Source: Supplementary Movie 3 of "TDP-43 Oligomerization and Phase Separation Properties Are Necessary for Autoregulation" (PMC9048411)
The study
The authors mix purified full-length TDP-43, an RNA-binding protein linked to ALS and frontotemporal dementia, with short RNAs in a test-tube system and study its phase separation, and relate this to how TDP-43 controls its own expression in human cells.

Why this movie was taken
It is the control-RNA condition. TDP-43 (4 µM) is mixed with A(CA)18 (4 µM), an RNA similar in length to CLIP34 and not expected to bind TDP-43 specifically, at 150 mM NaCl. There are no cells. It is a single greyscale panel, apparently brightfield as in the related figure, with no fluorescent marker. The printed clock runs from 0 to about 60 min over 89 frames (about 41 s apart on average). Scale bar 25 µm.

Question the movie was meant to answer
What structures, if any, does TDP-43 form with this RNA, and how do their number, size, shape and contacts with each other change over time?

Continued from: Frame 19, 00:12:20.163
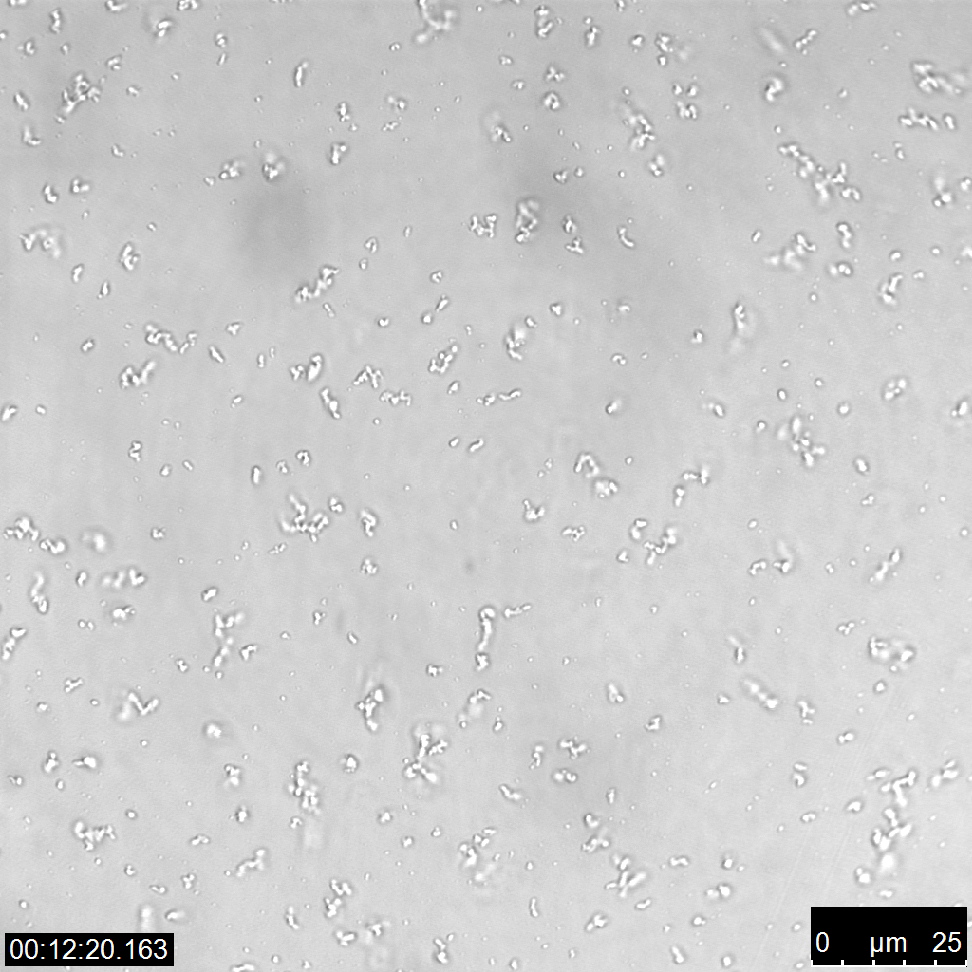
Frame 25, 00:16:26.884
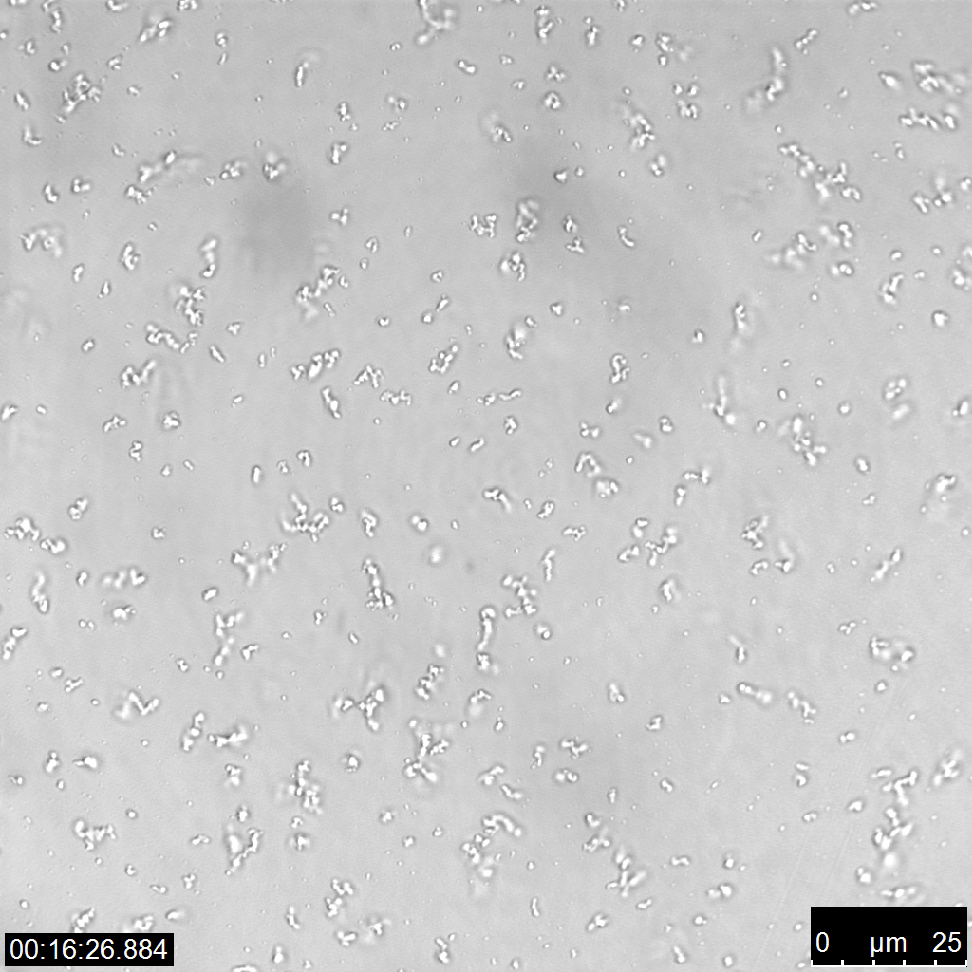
TDP-43 continues to coarsen by delivery over these four minutes, and the surface grows more crowded with separate branched islands rather than a connected network. Some assemblies land ready-made in gaps, including a hooked cluster. Others extend residents: a tall, branched piece comes down against a small resident by 14:23, making a beaded chain about 8 µm long. One beaded cluster gains a side arm, a short chain lengthens, and a long piece settles against a curled resident. In one once-empty area, successive arrivals build on each other: a small upright piece settles first, and a branched mass joins it by the end, in a multi-armed cluster roughly 12 µm across with one end still blurred. A three-pronged cluster sharpens in the last 41 s but apparently stops short of its neighbours. Another drifts about 5 µm while landing, then stays put, so contact is still probably decided by flow and chance.

A beaded chain that was still half-settled tilts within the first 41 s, one end sharp and the other blurred, and holds that pose for over three minutes. That, with the lengthened chain's beads staying distinct for about two minutes, extends the evidence for gel-like or very slowly relaxing contacts. A few blurred assemblies remain, so supply has not run out.

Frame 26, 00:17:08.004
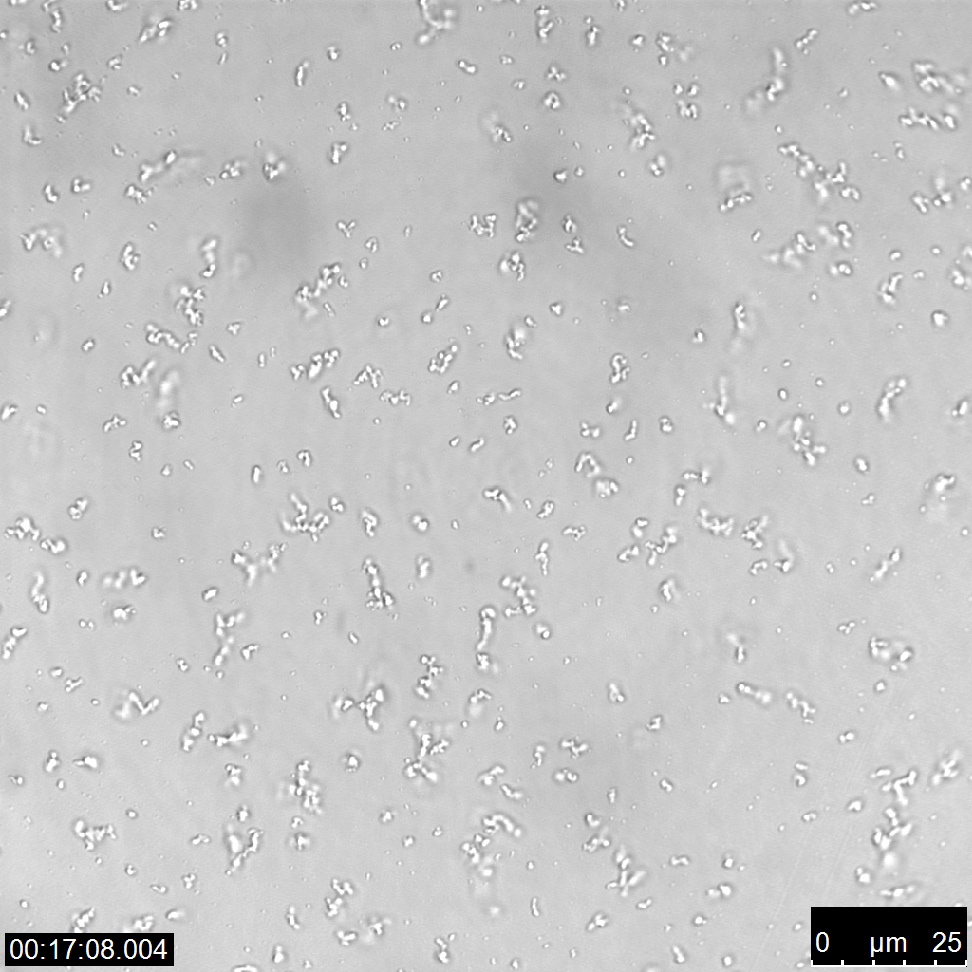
TDP-43 is still being delivered from solution as ready-made assemblies, and some of the pieces seen hovering a step ago have now landed. A branched newcomer about 6 µm wide comes to rest beside a resident cross but apparently stops short of it. Near the centre, a short chain gains a small forked end as the blurred piece above it disappears, so the two have probably joined, making a chain about 7 µm long. Another assembly, once partly blurred, is now a sharp, beaded chain, most likely because its raised part settled.

Small pieces shift about 2–3 µm in differing directions as they come into focus, so shared flow cannot explain every movement; tumbling, diffusion or local flow probably contributes. One short chain also turns, so it is only loosely held. A half-landed cluster, sharp along one edge, and several fainter masses show that supply continues. Established branched clusters, including the tall beaded chain, show no visible rounding, as expected if their contacts are gel-like.

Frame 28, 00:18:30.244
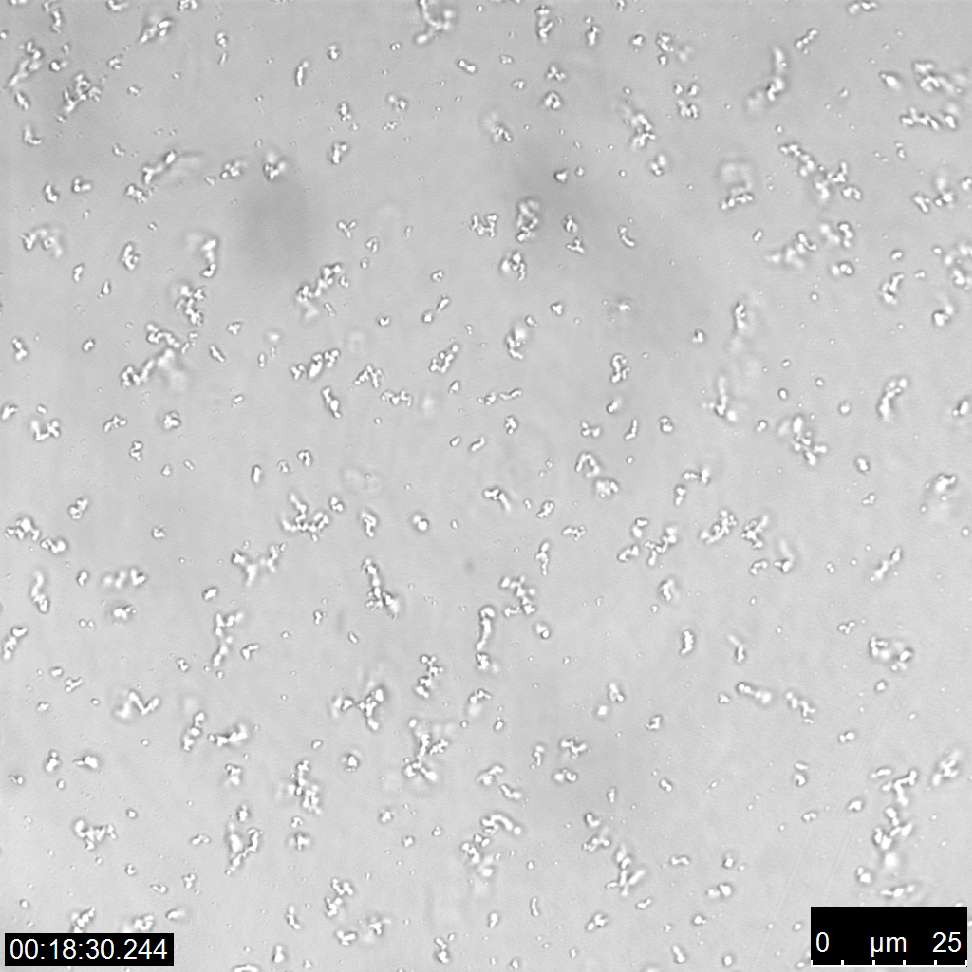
TDP-43 assemblies now start to bridge neighbouring residents. A blurred, elongated mass between two chains shifts about 3–4 µm in the first 41 s and comes down against one of them. By the end it appears to span both, in a branched assembly about 10 µm across, though part is still out of focus and one junction is uncertain. Another hovering piece disappears as a beaded resident gains an arm and becomes a hook, and a chain gains a lump at its end.

Other arrivals stay separate: one lands compact, then becomes a beaded upright chain about 4 µm long, probably by turning rather than flowing. A larger resident chain also rotates within 41 s and holds its new pose with beads still distinct, so contacts between particles are stronger than the cluster's grip on the glass. That favours gel-like cohesion. Fresh blurred masses show that supply continues.

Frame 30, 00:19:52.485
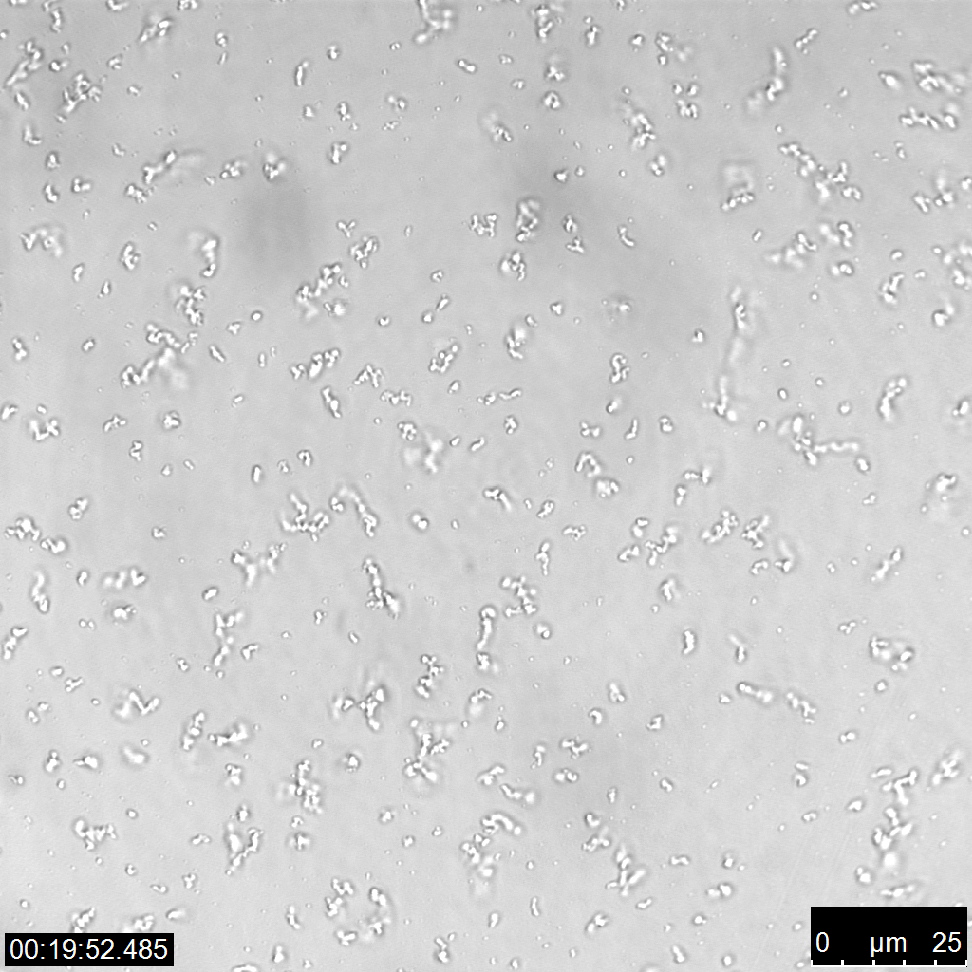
TDP-43 assemblies now link neighbouring residents into structures larger than a typical arrival. Blurred material hovering between two chains settles within the first 41 s and bridges them, giving a branched chain about 20 µm long. Its middle remains slightly out of focus, so contact along its whole length is unproven. In the second half, another cluster gains a thin arm about 7 µm long that almost reaches a separate resident. A third arrival lands on a small chain and makes it a bent assembly, unchanged 41 s later.

Several pieces shift about 2–7 µm while sinking, but not in one clear direction. Bulk flow may still carry some, with tumbling, diffusion or local flow moving others, and resident crowding raises the chance of contact. One lands against a small resident, while another remains alone.

The bridge stays slender instead of drawing its ends together, which suggests gel-like or very slowly relaxing contacts, though glass adhesion could also anchor both ends.

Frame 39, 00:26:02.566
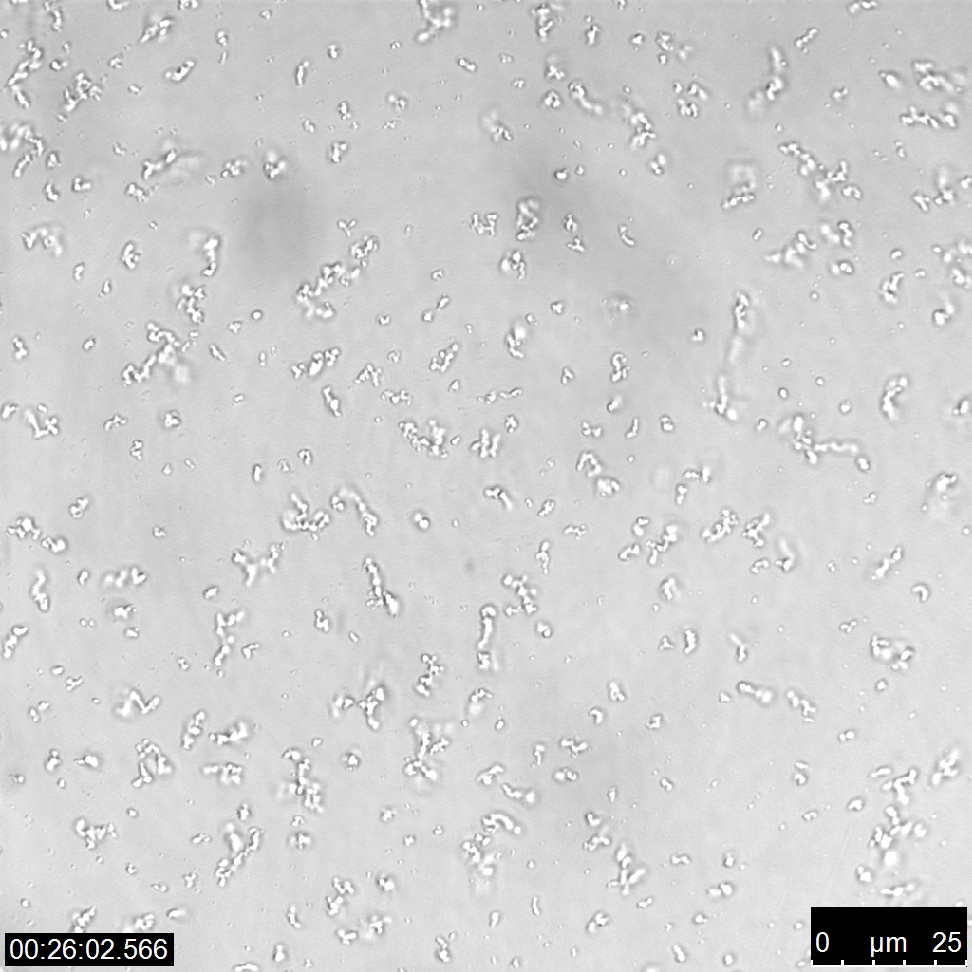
Delivery of TDP-43 from solution is now slowing, probably because most of the suspended assemblies have already sedimented. Over six minutes only about five pieces land per minute, roughly half the rate just before, and few blurred masses remain.

Those that arrive still build on residents. Two neighbouring branched clusters now look linked by added material into an assembly about 17 µm long, and two pieces of an upright chain appear joined at about 10 µm. A large branched assembly gains a side piece by 23:18. A crescent and several elongated pieces settle alone, and a small newcomer beside a compact resident still keeps its gap.

The slender bridge of about 20 µm persists for the whole interval without shortening or thickening, and the crescent stays open for nearly three minutes. This strengthens the case for gel-like or very slowly relaxing contacts, although glass may still hold the ends. One newly landed arch does become a compact piece within the first 41 s, losing its blurred arm. It was probably still turning as it settled, though folding or loss of a weakly attached arm cannot be excluded.

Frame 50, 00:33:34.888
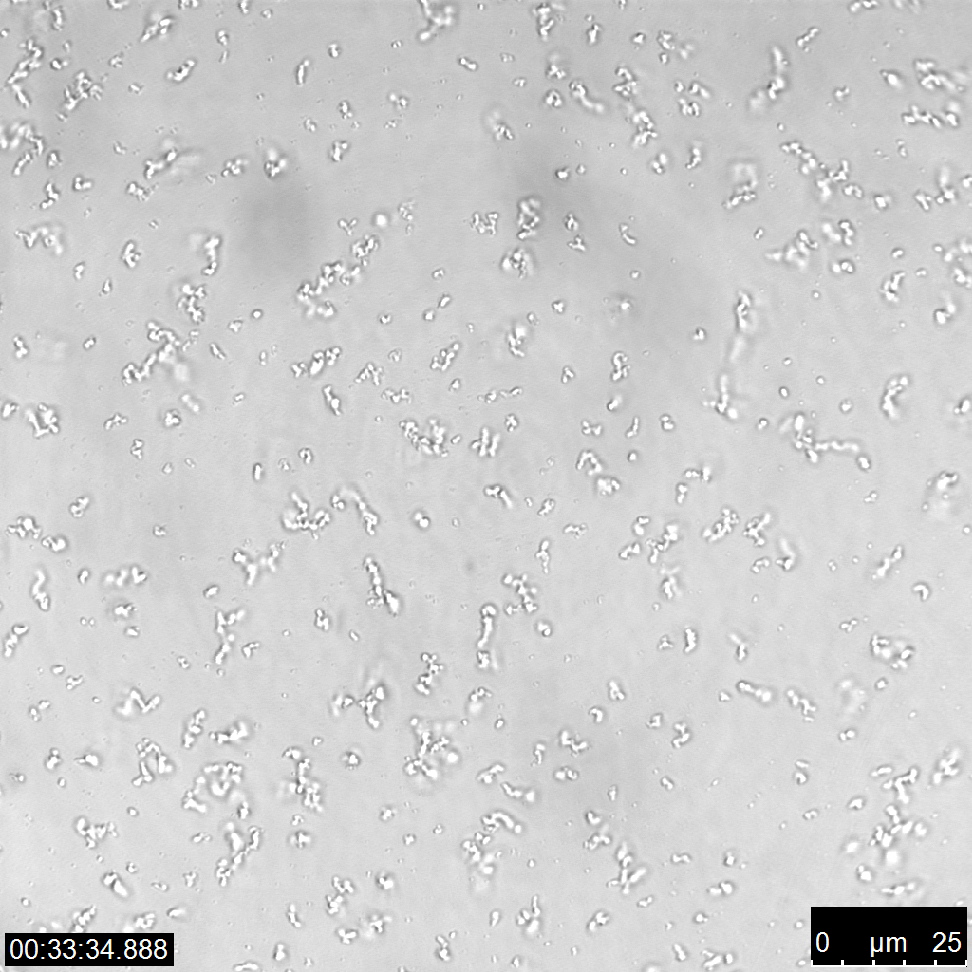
TDP-43 coarsening has become a slow trickle: only about fifteen to twenty new additions settle in seven and a half minutes, probably because much of the suspended material is already down. Nearly all residents keep their positions, so most are now firmly held by the glass.

Late arrivals still build on residents. A short beaded piece first gains a neighbour at one side by 30:09. Blurred material then appears between and below them by 30:50 and sharpens over the next minute or two, leaving an open, curved assembly about 9 µm across. Some junctions may not be true contacts. Elsewhere, one cluster extends toward a neighbour below it, and several pieces land alone.

An open V-shaped cluster now looks filled in because a captured piece landed there: a blurred mass hovers beside it at 32:53 and is gone as the gap fills 41 s later. The slender 20 µm bridge has now lasted more than 13 minutes without visible shortening, further evidence for gel-like or very slowly relaxing material, with glass anchoring still possible. About five blurred masses hover at the end of the interval, so delivery has not ended.

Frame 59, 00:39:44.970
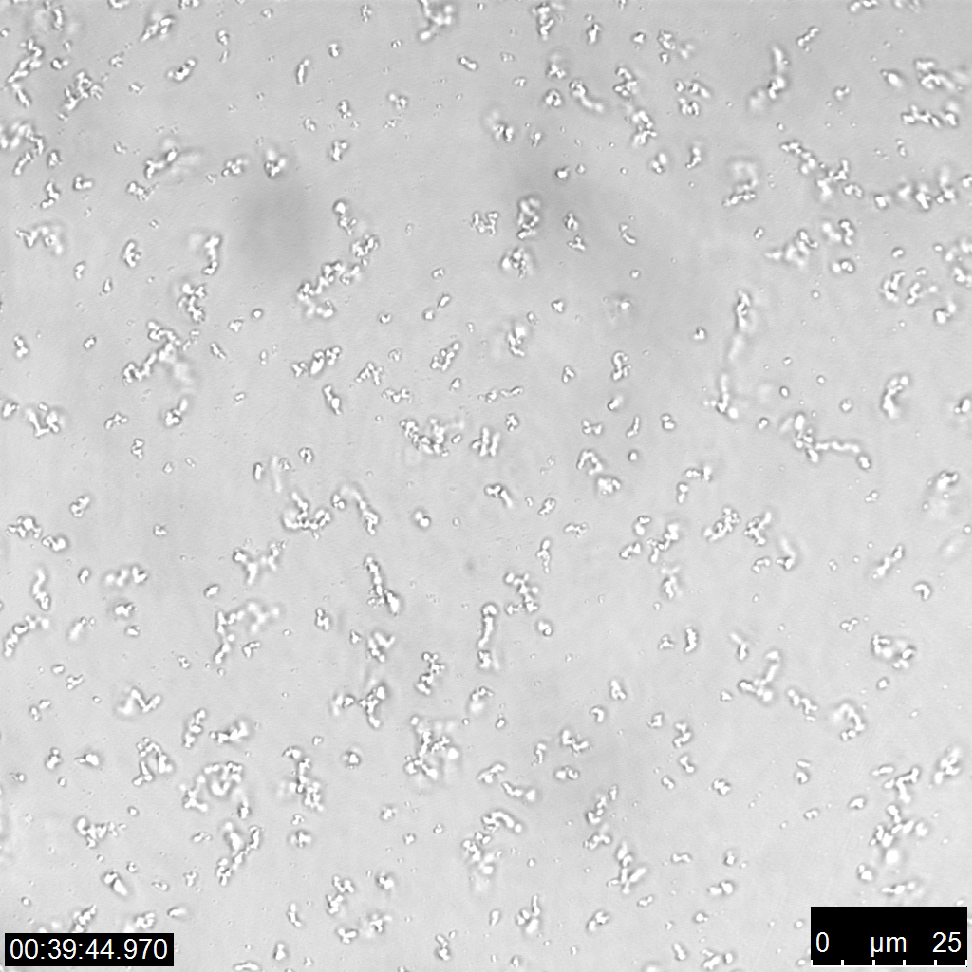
TDP-43 assemblies are still being delivered, slowly, but a large share of the late arrivals now lands on or beside residents, as expected on a crowded surface. In the clearest case, a blurred mass appears near an upright branched chain by 37:00, drifts about 5–6 µm toward it, and seems joined by 38:22. It is still out of focus at 39:44, so part of the roughly 10 µm assembly may be raised above the glass. New material also lands between residents elsewhere, leaving a broken row about 15 µm long with uncertain junctions, and a short bar gains an arm to become a Y.

A hovering mass settles as an open arch and does not collapse into a drop. The slender bridge has now lasted about 20 minutes unchanged, again favouring gel-like or very slowly relaxing contacts, although glass may hold its ends. Residents stay where they are while new pieces settle around them, so detachment from the glass is rare by now.

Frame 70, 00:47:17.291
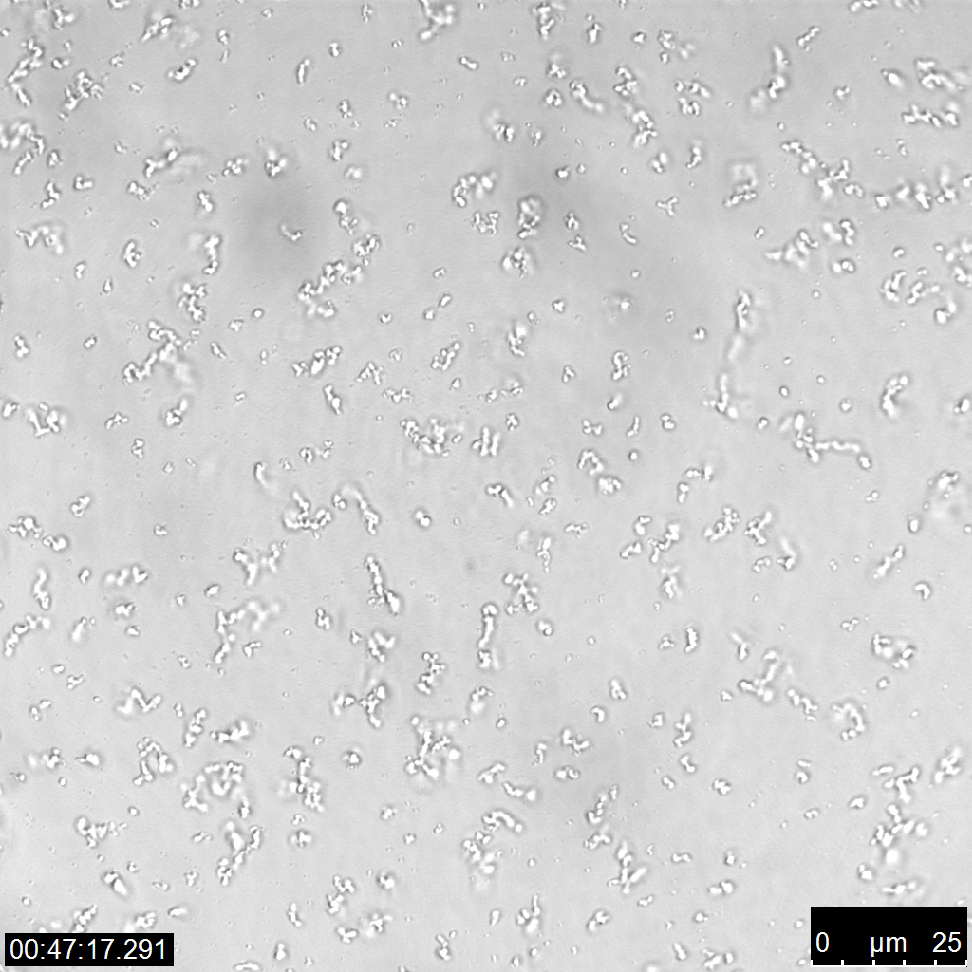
TDP-43 assemblies are still trickling onto the surface, roughly twenty visible additions in seven and a half minutes, so the rate has barely changed over the last twenty minutes. Most newcomers are about 2–4 µm, only slightly smaller than earlier ones. The exception is a beaded arch about 7 µm across that lands beside a compact resident, with contact unresolved, so large assemblies either lingered high in the chamber or kept growing there.

Capture continues without fusion. A compact resident becomes a broader row, a short piece gains a neighbour above it, and the Y-shaped cluster acquires a blurred side extension by 45:55. Contact still fails sometimes: a blurred mass beside a short upright chain at 44:32 has left that spot by 45:55.

The 20 µm bridge has now persisted for about 27 minutes without visible shortening. Most older branched clusters also keep their outlines, consistent with gel-like or very slowly relaxing contacts, although glass adhesion may contribute.

